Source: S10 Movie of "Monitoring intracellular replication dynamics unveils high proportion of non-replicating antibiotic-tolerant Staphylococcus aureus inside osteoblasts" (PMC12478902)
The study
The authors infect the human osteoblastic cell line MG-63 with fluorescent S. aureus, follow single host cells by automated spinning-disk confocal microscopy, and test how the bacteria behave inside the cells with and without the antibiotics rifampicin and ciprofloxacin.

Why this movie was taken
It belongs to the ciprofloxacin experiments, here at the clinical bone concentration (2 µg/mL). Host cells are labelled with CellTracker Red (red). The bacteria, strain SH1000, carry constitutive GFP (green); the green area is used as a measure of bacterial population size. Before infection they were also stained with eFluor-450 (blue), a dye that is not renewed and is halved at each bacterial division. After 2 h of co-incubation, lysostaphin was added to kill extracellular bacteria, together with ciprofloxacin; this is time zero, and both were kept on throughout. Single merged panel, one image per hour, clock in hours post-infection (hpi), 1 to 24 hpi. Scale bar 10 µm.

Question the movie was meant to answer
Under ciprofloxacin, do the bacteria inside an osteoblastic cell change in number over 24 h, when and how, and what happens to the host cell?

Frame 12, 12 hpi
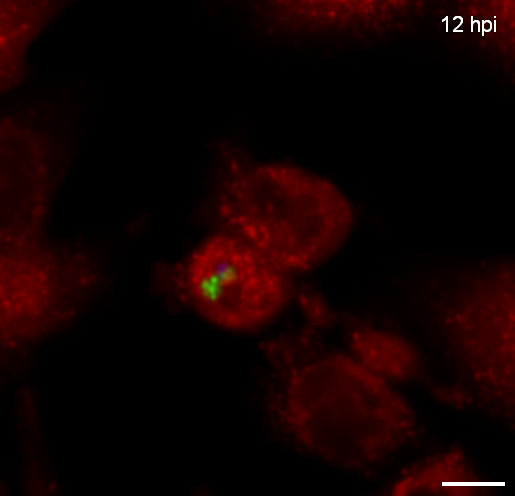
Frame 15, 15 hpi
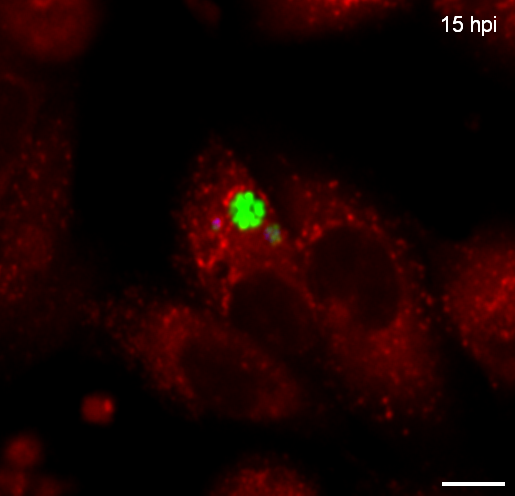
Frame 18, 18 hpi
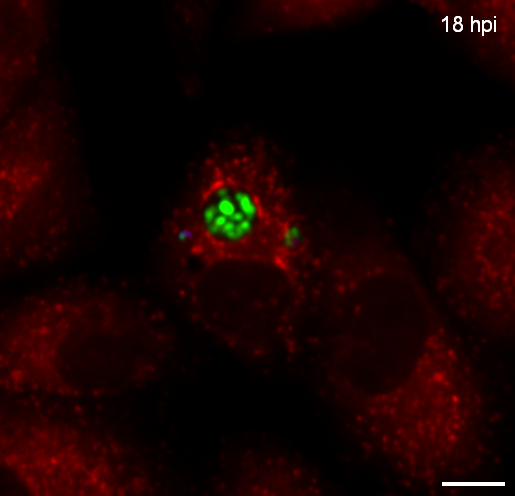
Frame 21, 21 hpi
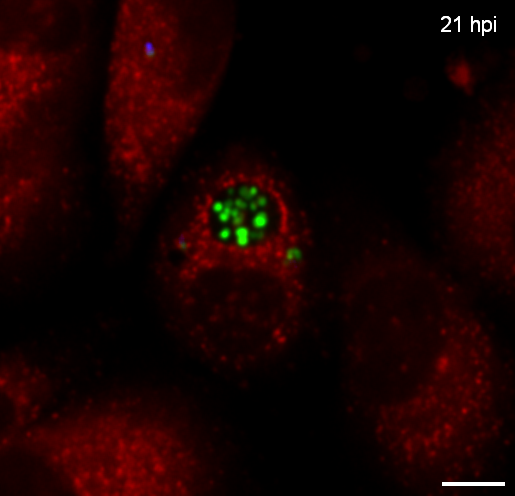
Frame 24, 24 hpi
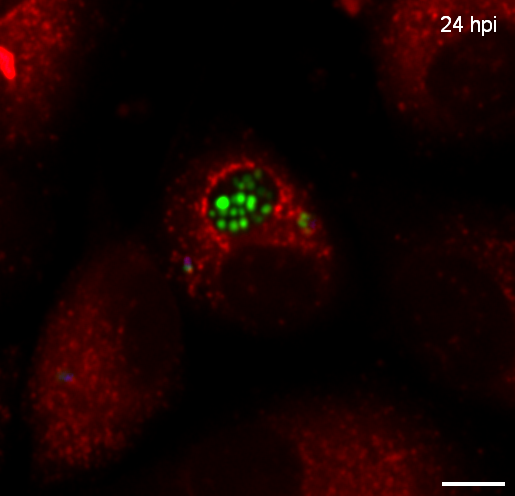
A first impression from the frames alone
A packed microcolony loosens into separate cocci inside a swelling round compartment, which then stops enlarging without rupture. Seen: a packed colony about 6 µm across at 15-16 hpi becomes separate cocci in a round CellTracker-poor space of about 9 µm at 18 hpi and 10.5-11 µm by 21 hpi. The space then holds its size to 24 hpi, while GFP-positive area changes little after 18 hpi. The few-lobed companion in the same cytoplasm gets no comparable dark halo. Inference: the compartment is a fluid-filled vacuole whose swelling is uncoupled from bacterial number and is local to this colony. Membrane fusion, osmotic water influx, a bacterial toxin or lysed cocci adding osmolytes could drive it. It may be an arrested infection state in which the bacteria stay confined and the host survives, rather than the packed growth followed by host loss described in the summary for the no-antibiotic movies.

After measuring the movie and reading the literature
Bacterial compartment swells around a loosening S. aureus colony
In the one ciprofloxacin-treated bone cell shown, the round space holding a tight ball of Staphylococcus aureus widened from about 6 to 11 micrometres in five to six hours as the cocci spread apart, then by one of three measures kept that size for three hours while the host cell looked intact.

This is one colony in one ciprofloxacin-treated cell. There is no second treated movie, membrane marker or z-stack, so vacuole identity, fluid entry, cause and any drug link could not be tested.

After mitosis, one daughter osteoblast carries a compact S. aureus colony beside small companions. The first reader saw that colony loosen inside a widening dark space. The pixels confirm it. In red alone there is a round, sharply bounded hole whose fitted diameter rises from 6.4 µm at 16 hpi to 8.8 at 18 and 10.9-11.0 at 21-24 hpi. Colony fill drops from 0.97 to 0.47 between 16 and 22 hpi, and the gaps are poor in host dye. The host keeps an intact outline, and red-bright puncta and crescents gather along the rim. The final plateau is less certain: a threshold edge falls from 10.8 to 9.5 µm and the GFP hull from 10.1 to 8.2 µm after 22 hpi, with fill back to 0.61.

Until 16 hpi the hole is full of bacteria, so its enlargement is ordinary growth. From 17 hpi space outruns bacteria: if spherical, volume rises about five-fold, against 0.9- to 2.6-fold for thresholded bacterial volume and 1.7-fold for intensity. Flat GFP in a slice therefore does not show that growth stopped, and the paper's own curve rises until about 22-23 h. A closed vacuole gaining fluid is the best explanation (about 0.65, inferred). Membrane fusion, osmosis, matrix, toxin and bacterial lysis cannot be separated.

Spaciousness does not need the drug. In 2 of 5 untreated movies opened, cocci sit apart with dark gaps or a halo: S4 at 13 hpi and S6 at 11 hpi, where GFP vanishes by the next hour while the host persists. The gradual widening was seen in 0 of 5. Colonies measured once in S5 and S7 were packed.

The paper prints this cell in Fig 6E, names it an arrested fast replicative phase and suggests a vacuole from its shape; S14 scores tight and loose vacuoles for one to three bacteria. The passages read do not describe swelling or loosening. Large electron-lucent vacuoles with S. aureus clusters, in LAMP-1-positive compartments, are known in endothelial cells. Eight searches found no swelling kinetics, which is a limited search.

The finding is real, partly explained and a new case of a known kind. A z-stack with LAMP1 and a fluid tracer, in treated and untreated cells, would settle whether the vacuole swells and whether separating cocci inflate pixel-based replication counts.

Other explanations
1. Slice or shape change (about 0.12): the section moves towards the equator, or the vacuole flattens with the respreading cell. For: no z-stack, cell flattens after 13 hpi, late measures disagree. Against: steady widening over 16-21 hpi and change in packing itself.
2. Bacterial growth alone (about 0.1 for 17-22 hpi; it does fit 14-16 hpi when hull fill is 0.93-0.97). For: 1.45-2.6-fold estimates at two thresholds and 1.7-fold by intensity. Against: even these lag a 5-fold volume, and fill falls.
3. Extracellular matrix separating cocci, or a cytosolic colony excluding dye (about 0.08). Against cytosolic: the irregular S4 colony at 4-6 hpi has red between its cocci. Matrix inside a vacuole is not excluded.
4. Lysis of some cocci supplying osmolytes, or a toxin, as sole cause (about 0.05). Summed GFP falls about 18% from 18 to 24 hpi, equally compatible with bleaching or defocus.
5. Display clipping: affects GFP at 14-16 hpi, not the red edge.

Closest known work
Nearest opened: PMC7714425 (passages): S. aureus in HUVEC only in membrane-bound LAMP-1-positive compartments, including large electron-lucent vacuoles; clusters of strains D32 and D53 in large vacuoles at 2-7 h, smaller numbers in lysosome-like organelles later. Same: large vacuoles holding clusters. Different: fixed endothelial cells, no ciprofloxacin time course. Left as new: the hourly widening of one compartment and cocci separating in a living osteoblast.
PMC5515828 (opened in passages): time-lapse in endothelial cells, transient multiplication then host control; no compartment swelling in the passages.
PMC8043190 (opened in passages): strains lacking PSMs persist in LC3-positive vesicles with less host lysis.
PMC9684519, PMC12696020 (opened in passages): low vacuolar escape linked to agr/PSM defects; no swelling in the passages.
Not opened, abstracts only: PMC6050959 (S. aureus grows in acid macrophage phagolysosomes); PMC5432432 (Rab20 and spacious M. tuberculosis phagolysosomes); PMC8746789 (spacious Listeria vacuoles).

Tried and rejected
Counting cocci by GFP peaks (8 at 18 hpi, 18 at 22 hpi): rejected, because packing and clipping hide cells. The first hull segmentation merged the companion at some times and was replaced by a local mask and a red-edge fit. The red-threshold rim failed at 14-15 hpi. A drug-specific reading of the dark space was rejected after untreated S4 and S6. Constant bacterial number was rejected as unproven. No same-method cavity fit was made in the other movies; only hull sizes at one time each.

